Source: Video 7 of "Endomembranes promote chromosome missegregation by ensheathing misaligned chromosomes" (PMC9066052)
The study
The authors examine chromosomes that fail to align during mitosis in human cells and lie among the endomembranes (mainly endoplasmic reticulum, ER) outside the spindle region, and test whether these membranes affect what happens to them.

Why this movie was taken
It tests a tool designed to pull the ER to the cell edge. Two live mitotic HCT116 cells are shown side by side: control without rapamycin (left) and with 200 nM rapamycin, added after the first frame (right). Both were pretreated with the CENP-E inhibitor GSK923295 (150 nM), then released, to produce misaligned chromosomes. Green: FKBP-GFP-Sec61β, an ER protein. Red: Stargazin-mCherry-FRB, a plasma membrane anchor; rapamycin links FKBP to FRB. Green and red overlap looks yellow to orange. Magenta: DNA (SiR-DNA). The caption does not explain the white arrows; they presumably mark the misaligned chromosome followed. The printed clock runs from 0 to 42 min over 15 frames (about 3 min apart). Scale bar 10 µm.

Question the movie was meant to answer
How do the ER and the misaligned chromosome behave over time in each cell, and does this differ with and without rapamycin?

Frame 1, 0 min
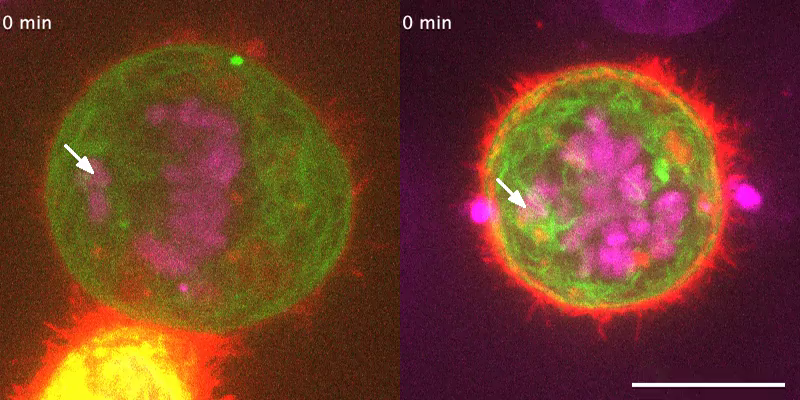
Both cells are held in mitosis with most chromosomes gathering at the spindle equator while at least one remains outside, among endoplasmic reticulum (ER) membranes. Normally the ER is largely excluded from the spindle and packs around it as layered sheets and tubules. Chromosomes reach the equator through kinetochore-microtubule attachment, and those near the poles rely on CENP-E, a plus-end-directed kinesin. Inhibiting CENP-E strands some of them; release lets the motor work again, though surrounding ER might still hinder capture or movement.

In the control cell, SiR-DNA shows a broad, fairly well formed plate. The arrowed DNA lies well away from it, near the cortex and among curved Sec61β-labelled membranes; it is about 4 µm long and may be two chromosomes end to end. The cell to be treated has a looser chromosome mass, probably at an earlier stage of congression, and its arrowed chromosome lies about 3 µm from the cortex beside dense ER. A small separate DNA body lies near the opposite cortex. This cell has not yet received rapamycin, so its ER still extends from the cortex to the chromosomes. The Stargazin anchor outlines its surface and fine protrusions more strongly than in the control. Along parts of the rim Stargazin already forms two parallel lines, roughly 0.7 µm apart, and some internal spots are probably trafficking vesicles. ER abuts this rim, so slight overlap cannot by itself prove tethering. Rapamycin should now draw ER outward by FKBP-FRB linkage, testing whether clearing it frees the chromosome.

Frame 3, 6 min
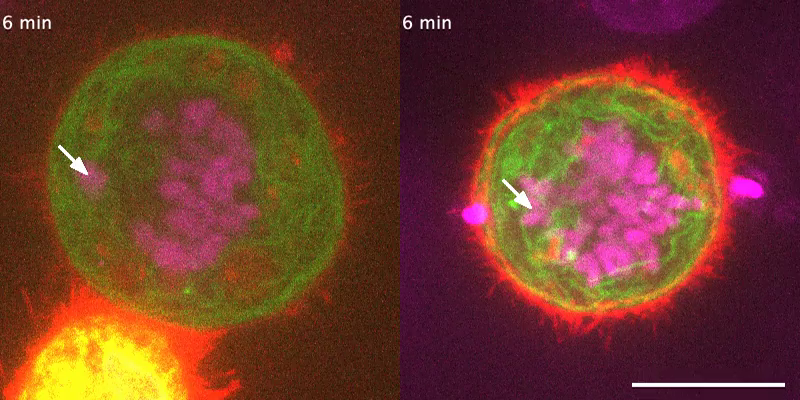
Six minutes in, the treated cell has not yet cleared its ER. FKBP-FRB linkage should begin at existing ER-plasma membrane contacts and spread as more membrane is drawn in, but Sec61β still fills the cytoplasm as sheets and strands reaching the chromosomes. Its overlap with Stargazin at the rim is little changed, so any tethering is probably at an early stage. The arrowed chromosome lies about 3 µm from the cortex at 3 min and nearly 4 µm at 6 min, still beside ER; fainter DNA partly bridges it to the main mass. So small a shift, with no lasting union, is not yet congression. The main chromosome mass rearranges but forms no compact plate.

In the control, the elongated arrowed DNA separates into two bodies by 3 min. The one nearer the plate is no longer distinct at 6 min: it may have congressed, perhaps helped by restored CENP-E, or left the focal plane. The arrowed one stays peripheral among ER, and the plate looks looser, possibly because the spindle tilted.

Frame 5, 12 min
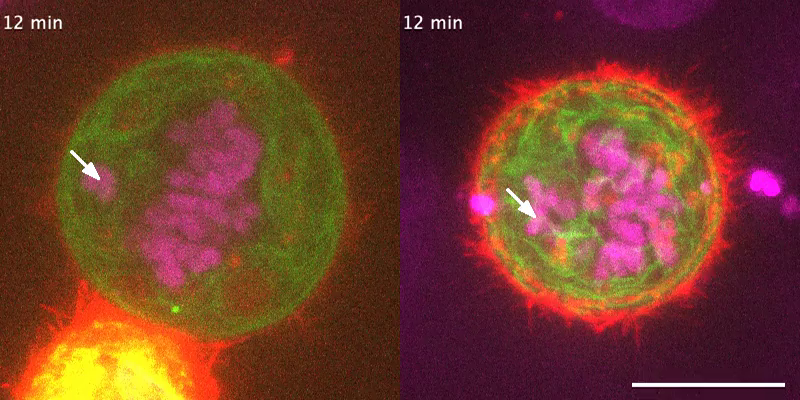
In the treated cell, rapamycin has not yet measurably moved ER to the cortex. By 12 min some Sec61β membranes look more concentric beneath the surface, but the rim holds no larger share of the ER than at the start, and Sec61β still does not follow the Stargazin pattern there. The rim looks thicker and patchier mainly because of the anchor itself: Stargazin's two lines are now clearer, lie slightly farther apart and carry spots between them. This may be membrane trafficking or early remodelling. ER strands still run through the interior and between chromosomes. Internal Stargazin patches also persist near ER; these probable vesicles carry FRB too, so they could tether some ER away from the cortex.

This cell's chromosomes are sorting: the main mass draws together into a rough, broad band, leaving the arrowed chromosome in a small cluster across an ER-filled gap. The small DNA body near the opposite cortex, already separate at 0 min and hard to tell from the edge of the mass at 6 min, is again clearly isolated at 9 and 12 min.

In the control, the plate becomes narrower and tilted within a largely ER-free spindle region. Its arrowed chromosome stays among peripheral ER, without clear congression.

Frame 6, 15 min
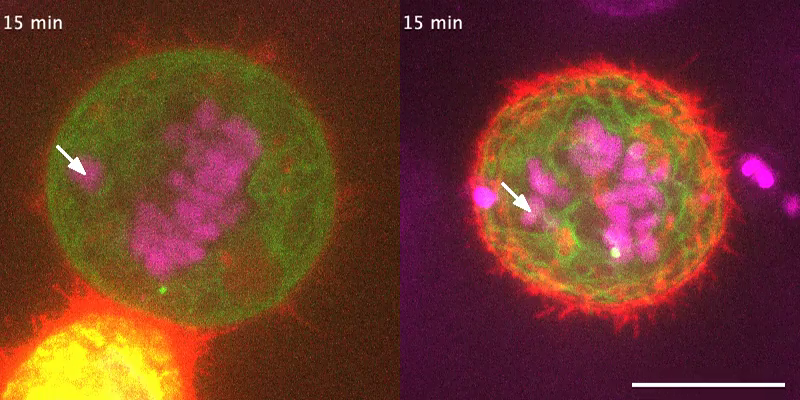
In the treated cell, ER is loosening from the interior but is not yet visibly tethered. Between 12 and 15 min the concentric Sec61β layers become less distinct and their signal falls modestly, at the rim as well as inside, so the section shows no net shift toward the cortex. Sec61β still fails to follow Stargazin at the rim, whose two anchor lines remain patchy. The ER strand crossing between the arrowed cluster and the main chromosomes shortens, and an ER-poor gap opens there. A change of focus or early ER rearrangement could explain this. ER still clings beside the cluster around an internal Stargazin patch, but similar neighbours were present before rapamycin, so vesicle tethering is only a guess. Surface protrusions are slightly fewer.

The arrowed chromosome has not congressed. It stays peripheral, though its cluster loosens and it separates more clearly from a longer neighbour. The main mass rearranges into clumps rather than tightening into a plate.

In the control, the plate narrows further, suggesting continued alignment of attached chromosomes. Its arrowed chromosome shifts only with the whole cell, and remains near the cortex among ER.

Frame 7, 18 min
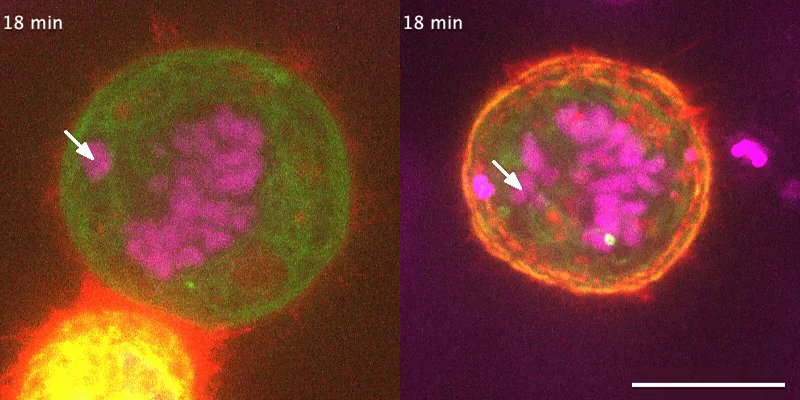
In the treated cell, ER relocation to the cortex now becomes abrupt. Within one 3 min interval Sec61β condenses into a sharp, nearly continuous rim that follows Stargazin closely for the first time. Interior Sec61β signal drops by about 30%, and most ER strands crossing it fade or disappear. The chromosomes remain sharp, so defocus alone is unlikely to explain the loss. The speed suggests cooperative zippering: each FKBP-FRB link probably holds neighbouring membrane close enough to form more. Where the rim looks doubled, ER is probably loading onto the two Stargazin lines seen from the start. Nearly all surface protrusions vanish in the same interval, perhaps because bound ER flattens the plasma membrane. Internal Stargazin patches persist, some with residual ER.

The main chromosome clumps join into a more continuous but still ragged band, while the arrowed chromosome and its longer neighbour stay outside it, moving mostly with the cell. Clearance therefore precedes any clear congression.

In the control, ER still fills the peripheral cytoplasm around the arrowed chromosome, which remains near the cortex. Its plate looks broader, possibly from spindle tilt or focus.

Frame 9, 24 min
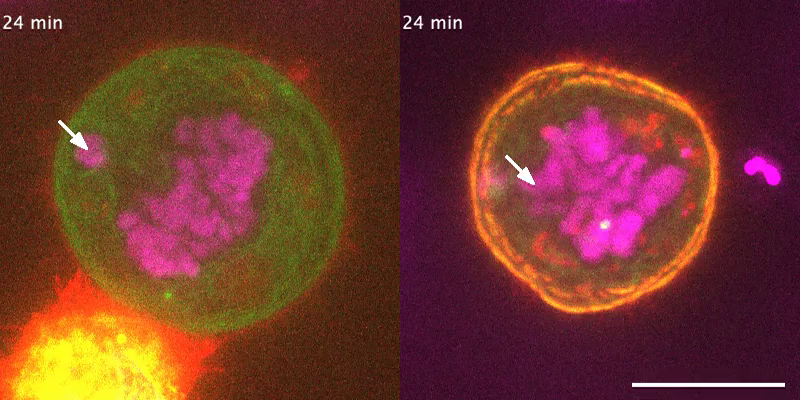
ER capture at the cortex is nearly complete in the treated cell. Sec61β forms a smooth, often doubled rim with Stargazin, and the interior retains mainly haze instead of sheets, with almost no protrusions left. Stargazin already showed two lines before rapamycin, and Sec61β now occupies both, so the inner line is an anchor-bearing layer that captured ER rather than merely a second ER layer. Its nature is unknown. Internal Stargazin patches carry only faint Sec61β, so vesicles hold little of the ER inside.

The arrowed chromosome now meets the main mass: a gap still separates them at 21 min, but by 24 min it is continuous with the near edge. It moves only about 0.5 µm inward relative to the cortex, while the mass spreads toward it, so spindle rotation or rearrangement may contribute alongside microtubule-driven congression. DNA at the arrow blurs as they meet, so a change in depth could add to the apparent union. The longer neighbour is no longer separate, and the plate remains ragged. A small DNA body persists near the opposite cortex.

In the control, ER still surrounds the arrowed chromosome, which stays near the cortex, well separated from the plate.

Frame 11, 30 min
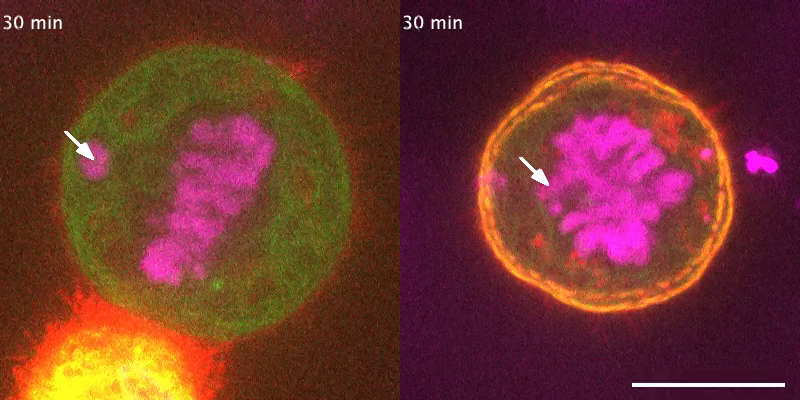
In the treated cell, the cortical ER trap is holding while the chromosomes consolidate inside a largely ER-cleared interior. Sec61β stays locked with Stargazin in the doubled rim, so relocation appears to have reached a plateau. The main mass changes from irregular clumps with gaps at 27 min to a fuller rosette with arms pointing outward at 30 min. This probably reflects ongoing congression, perhaps in a plate seen partly face-on, so alignment is hard to judge. The arrowed chromosome stays at the rosette's edge, now nearly 5 µm from the cortex; it has joined the mass, but integration into a plate is not yet shown. The DNA at the nearby cortex brightens at 27 min and fades by 30 min. It is the body that sat at the cell surface from the start, brighter than any chromosome when in focus, so it is probably extracellular debris. Its fading suggests that this side of the cell shifts in depth, a caution for the chromosome beside it. The small body near the opposite cortex persists.

In the control, the plate narrows into a straighter band, so its spindle is aligning attached chromosomes. Yet the arrowed chromosome remains among peripheral ER, suggesting a local problem rather than general failure of congression.

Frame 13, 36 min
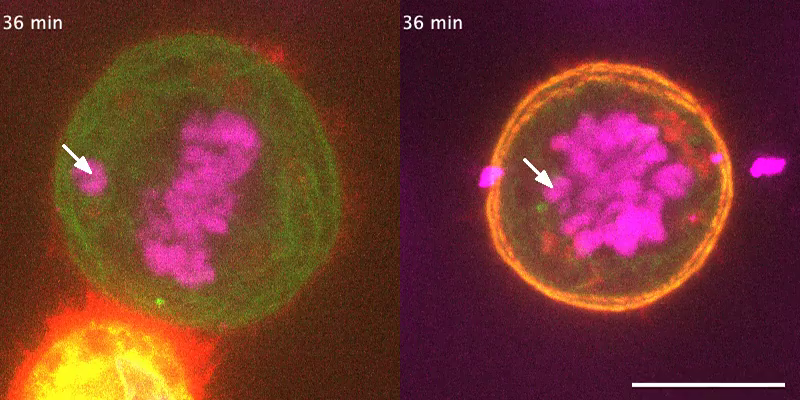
The treated cell is now holding its chromosomes together inside a stable, ER-cleared interior. The Sec61β-Stargazin rim stays doubled but becomes rounder and smoother, suggesting that tethered membrane is settling around the cortex rather than still being gathered. The DNA rosette keeps its size, about 10 µm across. The arrowed chromosome remains a rounded lobe on its edge, with a dimmer gap behind it than at 30 min, so it stays with the mass but is still only loosely part of it. A probably face-on plate cannot show whether it is properly bioriented. The bright DNA at the nearby cortex returns at 33 min and by 36 min projects beyond the rim, which further supports extracellular debris rather than a misaligned chromosome.

In the control, layered ER still encloses the arrowed chromosome near the cortex. The plate narrows at 33 min, then looks broader, probably from tilt or rearrangement. Neither cell has entered anaphase; unresolved attachments could be sustaining the spindle checkpoint.

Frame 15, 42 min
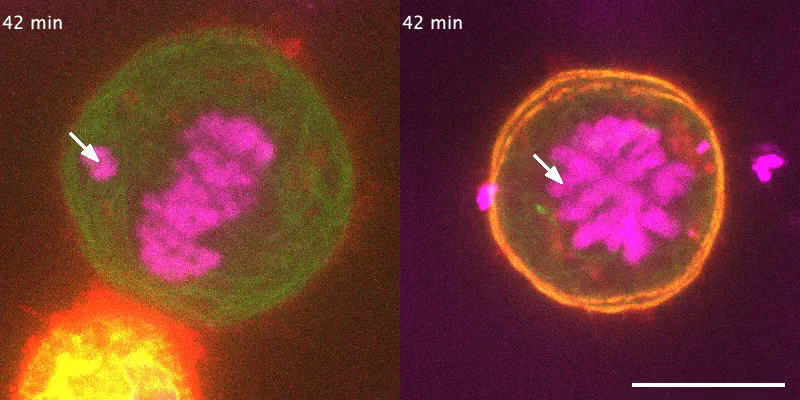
In the treated cell, the chromosomes settle into a clearer radial rosette while the ER stays trapped at the cortex. By 42 min distinct arms point outward from a common centre, as expected for a plate viewed along the spindle axis, where centromeres are held near the spindle and chromokinesins probably push arms outward. The arrowed chromosome now looks like one of these arms, supporting integration, though biorientation still cannot be judged. The small DNA body near the opposite cortex, touching the rim at 36 min, lies just inside it by 42 min beside Stargazin patches, and has not joined the rosette. ER clearance therefore has not brought in all the DNA, if this body is a chromosome at all.

In the control, the arrowed chromosome moves mainly with the cell and remains among peripheral ER, while the plate tilts and broadens. Neither cell enters anaphase. The contrast fits ER hindering congression, but one pair of cells, starting at different stages, cannot prove it.

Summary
In a mitotic cell, the spindle gathers chromosomes at its equator while the ER is largely kept outside. CENP-E inhibition leaves some chromosomes stranded among that ER, and inhibitor release lets the motor act again. Rapamycin should link ER-bound FKBP to the FRB anchor at the plasma membrane.

In the treated cell, Sec61β membranes fill the cytoplasm through 12 min and thin only modestly by 15 min, with no net shift to the cortex. Between 15 and 18 min they abruptly condense into a rim that follows Stargazin, and interior signal falls by about 30% (about 40% by 21 min). The arrowed chromosome is still outside the main mass at 21 min, meets its edge by 24 min, stays a loose lobe at 36 min and looks like one arm of a radial rosette by 42 min. It ends about 5 µm from the cortex, against 3 µm at the start. Clearance therefore comes before lasting union.

In the control, the ER keeps its layered peripheral organisation. Its plate narrows, broadens and tilts, yet the arrowed chromosome stays about 2.5 to 3.5 µm from the cortex among ER throughout. A ring of ER between it and the plate in many frames may mark a spindle pole, which would place the chromosome behind that pole. Neither cell enters anaphase by 42 min.

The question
The movie answers the question partly. It shows clearly that the ER behaves differently: frames at 15, 18 and 30 min show Sec61β moving to the cortex only with rapamycin and staying there. The arrowed chromosomes also differ: the treated cell's joins the main mass (21 to 24 min) and remains with it to 42 min, while the control's stays peripheral.

Whether ER clearance caused the joining is not settled. The cells began at different stages, and fainter DNA already partly linked the treated chromosome to the mass before 12 min. The mass also spread toward it, this side of the cell seemed to shift in depth from 24 to 30 min, and the probably face-on plate hides alignment along the spindle axis. Each condition is one cell, and rapamycin without the tethering pair was not tested.

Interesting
1. The treated cell loses nearly all its surface protrusions between 15 and 18 min, just as its ER docks. Captured ER may flatten the membrane or weaken its link to cortical actin. The loss is clear, its cause uncertain. Imaging actin and measuring membrane tension, with rapamycin but no FKBP-tagged ER as a control, would test this.

2. The doubled rim is not made by ER capture. Stargazin already forms two lines about 0.7 µm apart in this cell at 0 min, and Sec61β settles on both from 18 to 21 min. The inner line could be folded plasma membrane, flattened Stargazin vesicles or the curved surface seen at two depths. I am confident of the timing, not of its origin. Electron microscopy and an extracellular membrane dye could distinguish these.

3. A small DNA body near the opposite cortex is already separate at 0 min and stays apart after clearance, beside Stargazin patches at 42 min. It may be an unattached chromosome, a fragment or debris; I am unsure. Z-stacks with kinetochore and microtubule markers would tell, and show whether it could sustain the checkpoint.

